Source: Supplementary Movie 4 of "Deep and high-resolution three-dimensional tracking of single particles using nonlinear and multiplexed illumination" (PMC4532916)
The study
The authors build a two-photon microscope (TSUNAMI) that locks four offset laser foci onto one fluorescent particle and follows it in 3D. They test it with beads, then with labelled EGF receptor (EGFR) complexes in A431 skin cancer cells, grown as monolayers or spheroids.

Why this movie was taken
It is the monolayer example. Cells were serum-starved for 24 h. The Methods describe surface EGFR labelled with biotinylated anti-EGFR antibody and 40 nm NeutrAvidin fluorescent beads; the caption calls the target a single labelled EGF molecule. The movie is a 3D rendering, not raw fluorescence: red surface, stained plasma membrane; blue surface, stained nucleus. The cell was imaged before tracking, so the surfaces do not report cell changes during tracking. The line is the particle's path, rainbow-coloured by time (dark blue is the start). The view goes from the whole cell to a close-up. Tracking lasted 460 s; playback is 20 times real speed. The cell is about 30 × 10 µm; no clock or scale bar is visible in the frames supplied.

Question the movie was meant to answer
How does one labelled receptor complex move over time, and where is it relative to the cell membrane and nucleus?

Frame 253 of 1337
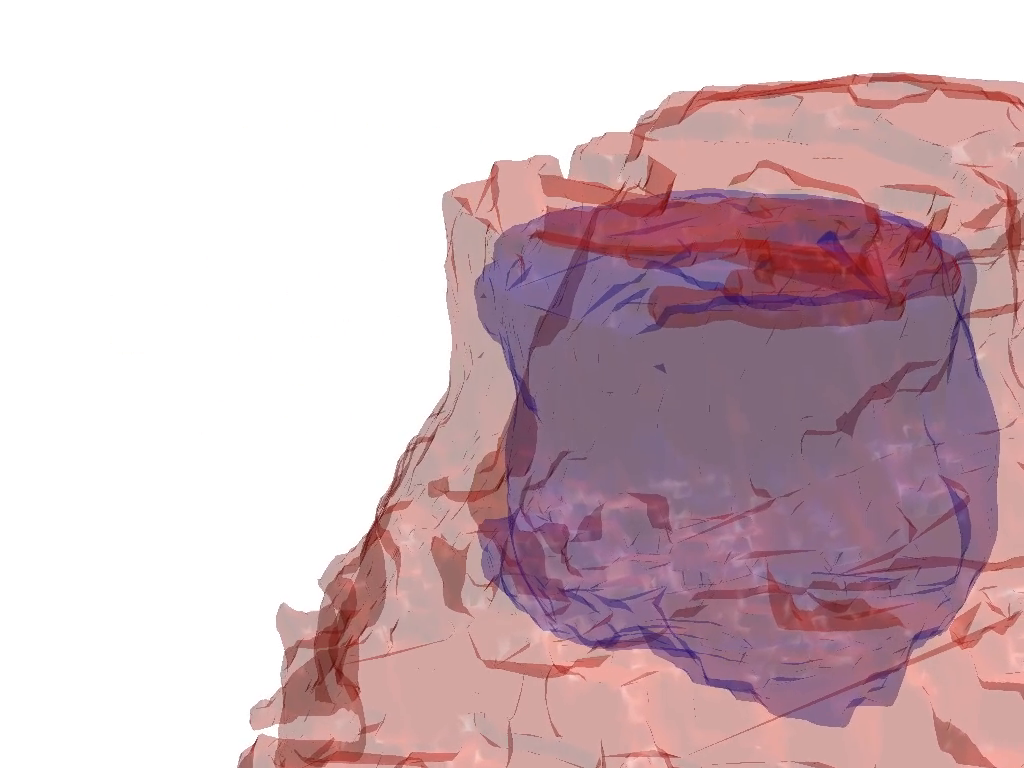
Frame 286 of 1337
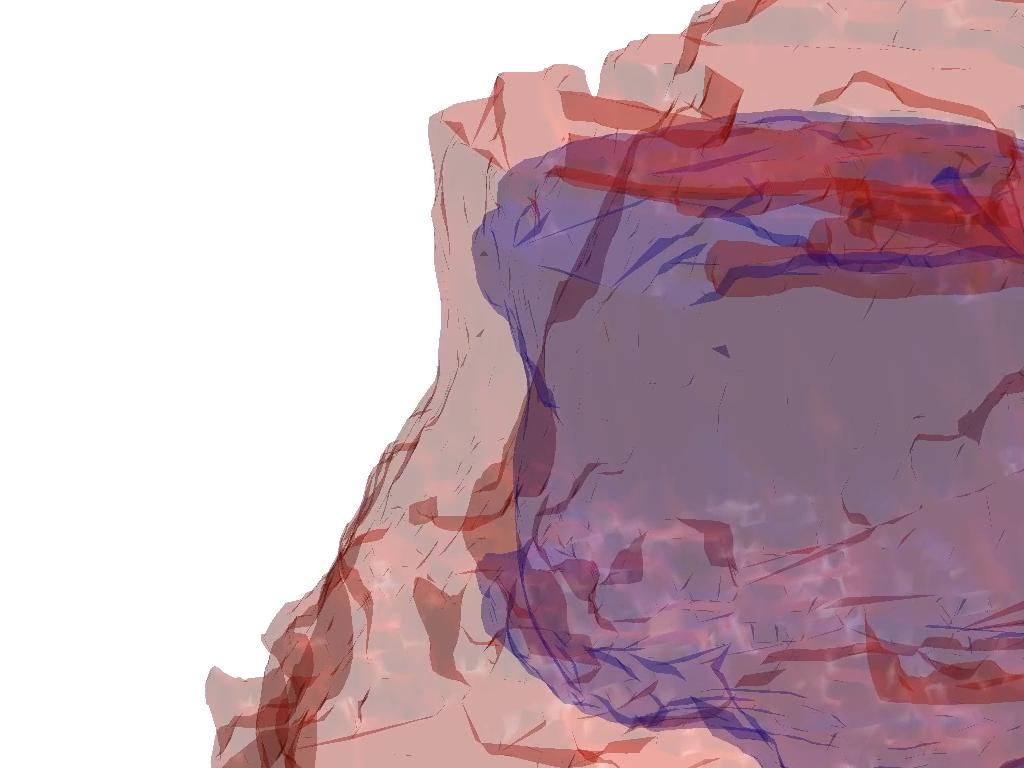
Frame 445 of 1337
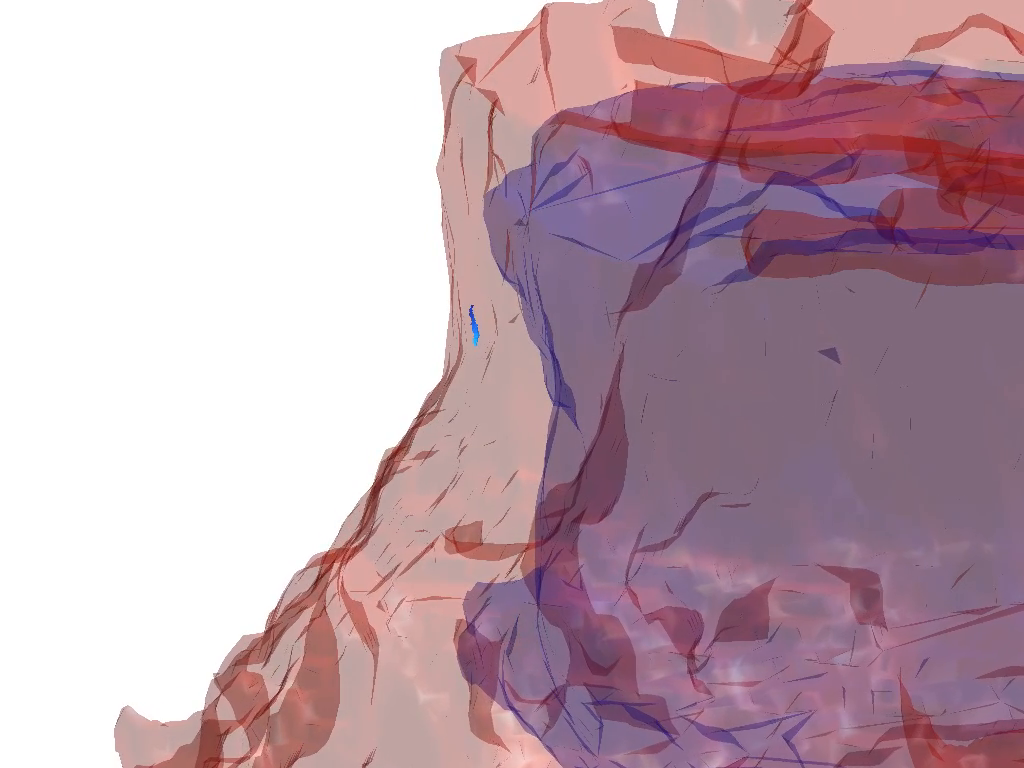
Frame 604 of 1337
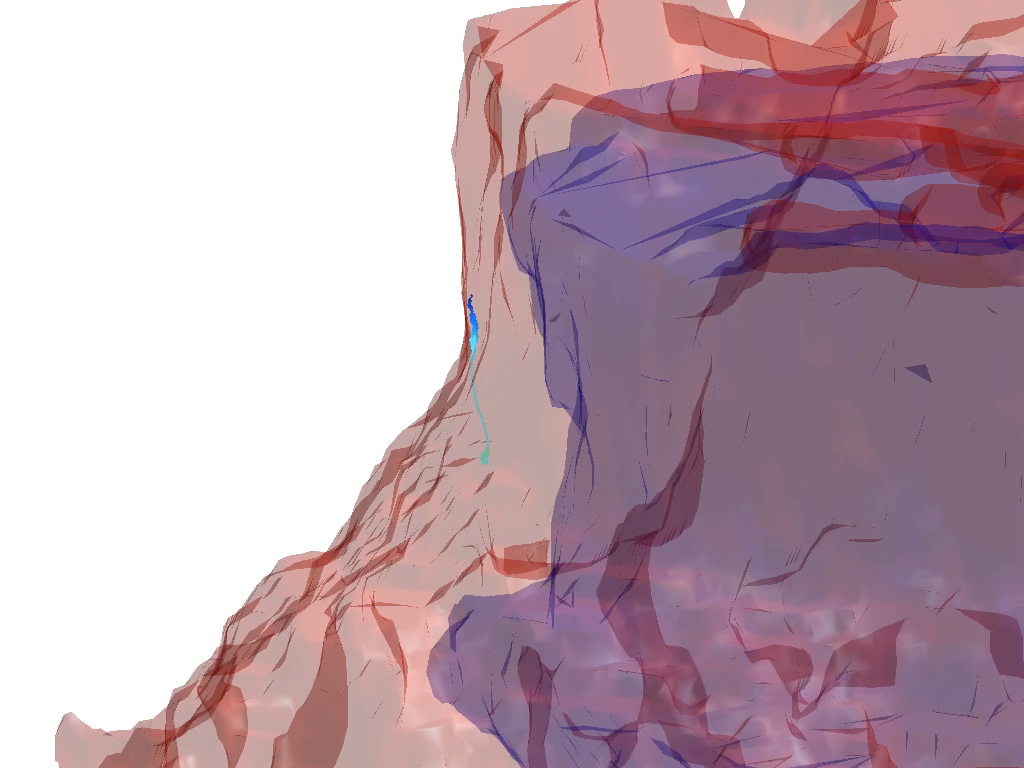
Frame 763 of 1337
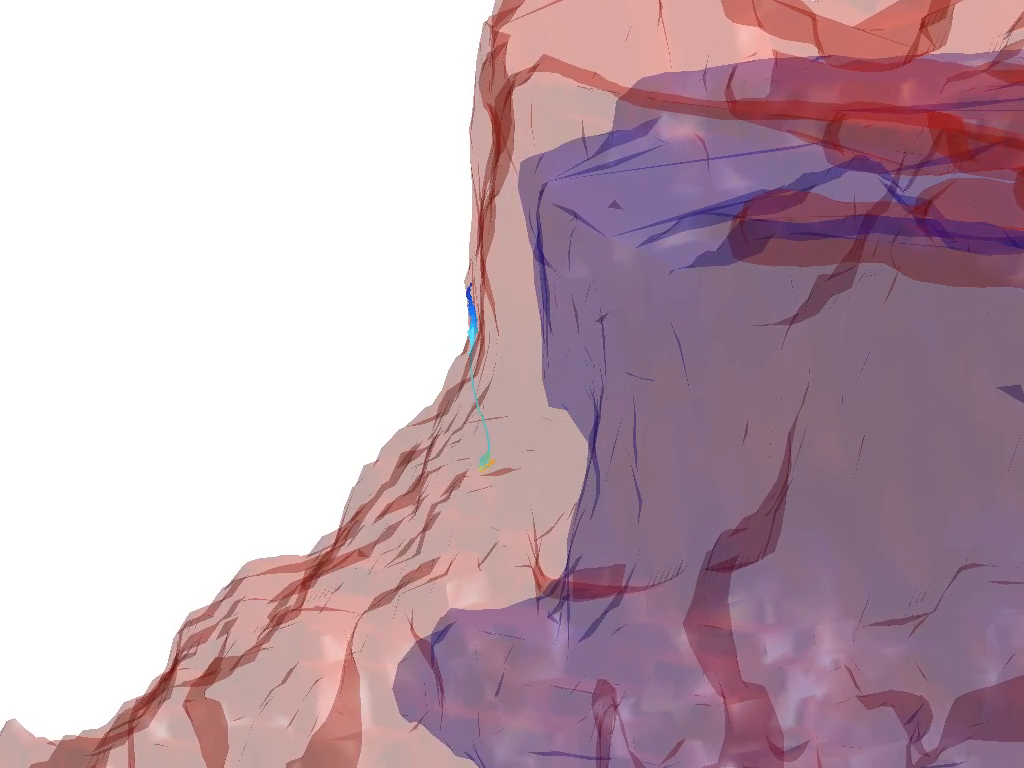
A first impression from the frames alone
One abrupt, non-repeated run separates slow creep from long confinement. Seen: the path is a short dense streak at frame 502. By frame 538 a thin, nearly straight segment about one and a half to two times the streak's length has been added, and no second run follows. The earlier notes place the run at frames 505-514. Established: short straight runs between pauses are typical of endosomes moved by motors. Inference: a newly internalised endosome engaged a motor once, then detached or was tethered. What triggered the switch, and why it happened only once in 460 s, is unexplained. This is one complex.

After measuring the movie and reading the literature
One receptor's sudden dash, already reported
In one cell, one labelled growth-factor receptor crept slowly for about two and a half minutes, dashed about one micrometre within roughly two seconds, and then stayed almost in place; the authors mark, time and describe this same event themselves.

The cause of this run is untested: no microtubule, motor, endosome or membrane-crossing marker, and no reference bead or raw track, is available. What can be checked is the motion.

In the one cell and one complex shown, the receptor creeps down the cell flank, makes one long fast run and then stays in a small region. The path's leading end hardly moves from frame 457 to 508, advances 88 pixels by frame 511, and is nearly still by frame 517. On approximate scales that is 1.0 µm in at most 2.2 s. A step-by-step test over 162 steps finds no second comparable run; two smaller apparent jumps are re-segmentation of old path. The pause is not absolute: the cloud shifts by about a quarter of a micrometre, and Fig. 3c has a smaller spike at about 313 s.

A single long run appears in two of three EGFR movies. Movie 5 shows it clearly, laterally rather than axially. Movie 6 does not: its particle reaches the nuclear surface by a slow irregular route.

The best guess is short motor-driven transport of an endocytic vesicle, about 60%. Rab5 endosomes do mostly short movements with occasional longer runs, EGF-quantum dots alternate between directed and non-directed motion, and the authors report no fast mode in 30 inhibited trajectories. Several results weaken it. The run lies along the flank, so entry is not shown. Azide and cold are broad. An isolated velocity spike in Fig. 4e at about 92 s has no long run with it, so spikes can have another origin, possibly a tracking glitch. Sliding on the membrane and an axial instrument step remain open at about 18% each. That the run occurred once does not call for a special trigger, since chance runs would do; this is inference.

None of it is new. The source paper circles the start of the run in Fig. 3, plots the spike at about 153 s, and states the preceding slow phase, a ramp, and about 2 µm/s over 1 µm. The Movie 4 caption calls it internalisation, and the text reports about 80% of 100 trajectories internalised. Supplementary Figs 9, 13, 14 and 15 were viewed and show population uptake, a different entry track, slow transport and the inhibited case. What remains is minor: a run drawn slightly longer than stated, and a confinement phase plotted without comment in the passages read. The finding is real, but it is the movie's own headline result.

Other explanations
1. Membrane-bound or actin-driven slide along the flank, about 18%. For: the path follows the steep edge; the surface predates tracking; rapid microtubule-independent 0.5 µm movements exist. Against: very few movements over 1.0 µm without microtubules, though in other cells.
2. Axial focus, stage or feedback jump, or recapture of another bead, about 18%. For: creep and run are both mostly along z; no reference bead or count trace for this track; Fig. 4e's unexplained isolated spike at about 92 s could be a tracking glitch; Supplementary Fig. 17 says many tracks may be one or two beads. Against: the path is continuous and curves laterally; 0 of 30 inhibited tracks had a fast mode; Movie 5's run is mostly lateral.
3. Rendering or codec artefact, about 1-2%. For: a faint ghost at frames 505-508. Against: the segment persists in later views and in Fig. 3b-d.
The remainder, about 2-3%, is unassigned.

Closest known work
PMC4532916 (source, opened): nearest; the identical event, so nothing about the run itself is new. PMC3167862 (opened, passages): Rab5 endosomes in HeLaM and RPE cells with rests, runs and dynein dependence; same kind of motion, but endosomes, with nocodazole and dynein tests. PMC3447934 (opened, passages): EGF-quantum dots in A549 cells, directed phases separated by non-directed ones; different cell, label and 2D population analysis. PMC12937800 (search listing only): pause-and-run transport. What is left as new: only small notes on the source figures (run drawn as 1.2-1.3 µm versus 1 µm stated; undiscussed confinement).

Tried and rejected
First segmentation of both spheroid movies returned nothing; redone for Movie 5, never for Movie 6. Two apparent later jumps (frames 946, 892) were checked and rejected as re-segmentation. Exact speed from decoded frames rejected (2.2 s spacing). The first report's 75% was lowered because Movie 6 and Fig. 4e count against a simple reading. The quoted 0.4 µm/s slow speed was not used as net transport: net advance is about 0.8-0.9 µm in 150 s, about 6 nm/s; noise or jitter is inferred. Mean squared displacement was not computed, since there is no raw 3D track.

